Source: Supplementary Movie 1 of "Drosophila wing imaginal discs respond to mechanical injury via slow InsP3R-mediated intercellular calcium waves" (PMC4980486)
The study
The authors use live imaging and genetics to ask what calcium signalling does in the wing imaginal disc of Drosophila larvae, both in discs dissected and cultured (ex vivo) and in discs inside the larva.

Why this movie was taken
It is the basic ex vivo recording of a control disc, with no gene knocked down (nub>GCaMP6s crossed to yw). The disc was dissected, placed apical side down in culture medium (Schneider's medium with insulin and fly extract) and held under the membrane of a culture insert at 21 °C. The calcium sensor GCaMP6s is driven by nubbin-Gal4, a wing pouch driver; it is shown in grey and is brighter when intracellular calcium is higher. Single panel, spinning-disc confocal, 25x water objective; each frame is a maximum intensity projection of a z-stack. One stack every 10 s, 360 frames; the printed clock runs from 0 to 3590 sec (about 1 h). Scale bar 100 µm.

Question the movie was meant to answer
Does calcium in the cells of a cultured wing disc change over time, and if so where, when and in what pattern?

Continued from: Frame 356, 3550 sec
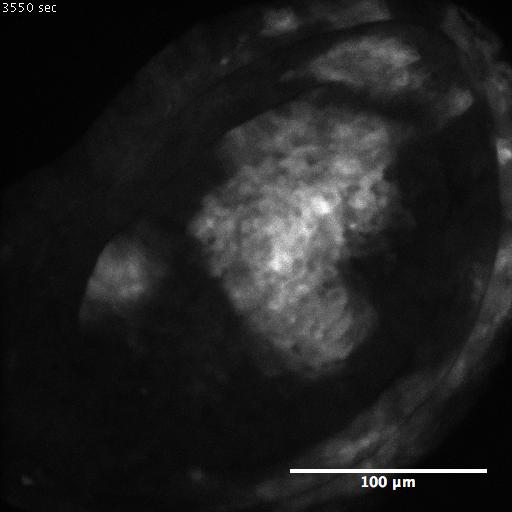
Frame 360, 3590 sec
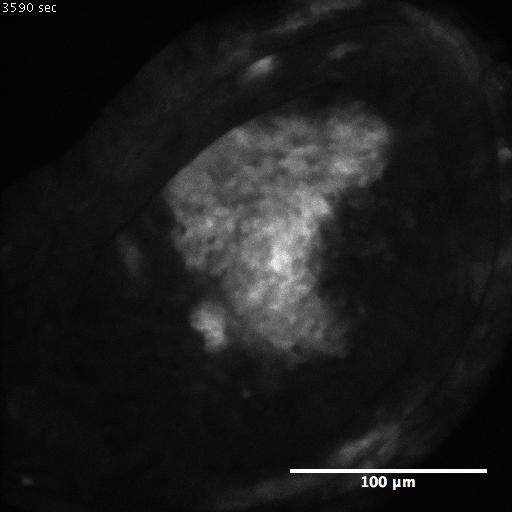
The sixth wave is still crossing the pouch as recording ends. Cells along the upper margin were recruited over 35-40 µm in 40 s, near 0.9 µm/s and faster than most earlier fronts, up to a smooth edge that is probably the pouch margin. Another cluster, first seen ahead of the front at 3560 sec, is now about 25 µm long. Behind them, recovery deepened the hinge-facing notch by about 10-15 µm, near 0.3 µm/s, clearing a bright cluster there.

The far-margin patch recruited none of the cells between it and the front and had faded by 3570-3580 sec, leaving only a small, faint group of cells. The upper hinge patch also cleared by 3580 sec. These transients lasted about a minute, against several minutes in the central pouch, perhaps because less IP3 is sustained there.

Over the hour, unperturbed pouch cells relayed six recurrent waves, with onsets roughly 9-14 minutes apart after the first, mostly from the same side. The response weakened as it repeated: typical elevation shortened from about 4.5 minutes in the second wave to just over three in the fifth, peaks fell by about 15 percent, and the share of the pouch elevated at once dropped from about three quarters to two fifths. Resting signal did not fall, so simple bleaching does not explain the shortening; less ligand, IP3 or stored calcium might. The movie shows the pattern, not its trigger.

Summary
Cells of the wing pouch and neighbouring hinge behave as a coupled excitable sheet. Each raises cytosolic calcium, recruits neighbours, stays elevated for minutes, then recovers and can fire again. This movie does not test the mechanism. Companion recordings do: in the discs shown with InsP3 receptor, SERCA or Innexin2 knocked down, only small patches or single cells flash, so ER calcium release, ER refilling and gap junctions are all needed. In similar cultures, drugs blocking IP3 receptors with store-operated entry, or gap junctions, also stop the waves [PMC5317010].

A first wave, already under way at 0 sec, crossed most of the pouch by 260 sec and had ended there by about 540 sec. Five more took hold near 490, 1260, 1880, 2400 and 3260 sec, roughly 9-14 minutes apart and from the same side; the last followed an abortive flash at 3100-3160 sec. The sixth was still spreading at 3590 sec. Fronts usually advanced at 0.2-0.6 µm/s, averaging 0.35-0.45, with stalls and faster stretches. Recovery followed, and waves tended to end as shrinking far-side islands. Hinge folds carried related activity, sometimes before and sometimes after the pouch. Small clusters also flared and faded, and some seeded wider spread.

The waves weakened. Typical elevation fell from about 260 s in the second wave to 190 s in the fifth, and the share of the pouch elevated together from about 76 to 41 percent.

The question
Yes, calcium in these cultured cells changes over time. The movie answers this clearly for one disc: the pattern is recurrent intercellular waves, plus local flashes, across pouch and hinge. Cells low at 0 sec are elevated at 830 sec, while much of the pouch is elevated at 830 sec, low at 1700 and 2480 sec, and partly elevated again at 3590 sec. Landmarks stay within a pixel, so tissue movement does not explain it.

Where waves truly begin is only partly answered, because the projection merges layers and hides cells in folds. The movie does not identify the trigger. Fly extract in the medium is the strongest candidate: in another study of cultured wing discs it was required for the waves, and undisturbed discs in the larva showed only short-range spikes [PMC5317010]. Repeated waves here therefore need not happen in an uninjured larva.

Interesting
First, clusters often fired ahead of fronts and were then absorbed, as may be happening at 3590 sec. They might carry waves across poorly relaying cells. I am confident they occur, less so that they help. In the companion movies with Innexin2 removed, cells still flash singly, which suggests that firing alone does not need gap junctions whereas spreading does. Small Innexin2 clones placed just ahead of a front, with unprojected stacks, would test whether early firing needs a link to the wave.

Second, waves two to six entered from the pouch side facing the trailing fold. Cells there may recover sooner or receive more trigger; the hinge probably supplied waves five and six. Against this, hinge activity also lit margin pouch cells at 2310-2420 sec without starting a wave, and in another study waves started in the pouch, the hinge started none, and the preferred site differed from disc to disc [PMC5317010]. The bias is clear in this disc, but its cause is uncertain. Compare orientations across discs, block hinge signalling, or uncage IP3 at different sites.

Third, elevation lasted about a minute in some marginal and hinge patches but several minutes in most pouch cells, and it shortened with each wave from the second to the fifth. Peaks fell less, by about 15 percent, and resting signal held steady, so bleaching alone is unlikely. IP3 supply, receptor inactivation, store content or the health of the cultured disc may be changing. I am confident of the trend in this disc, though it is one disc. Refreshing the fly extract midway would test whether ligand is running out; an IP3 sensor alongside a red calcium sensor would separate supply from clearance.

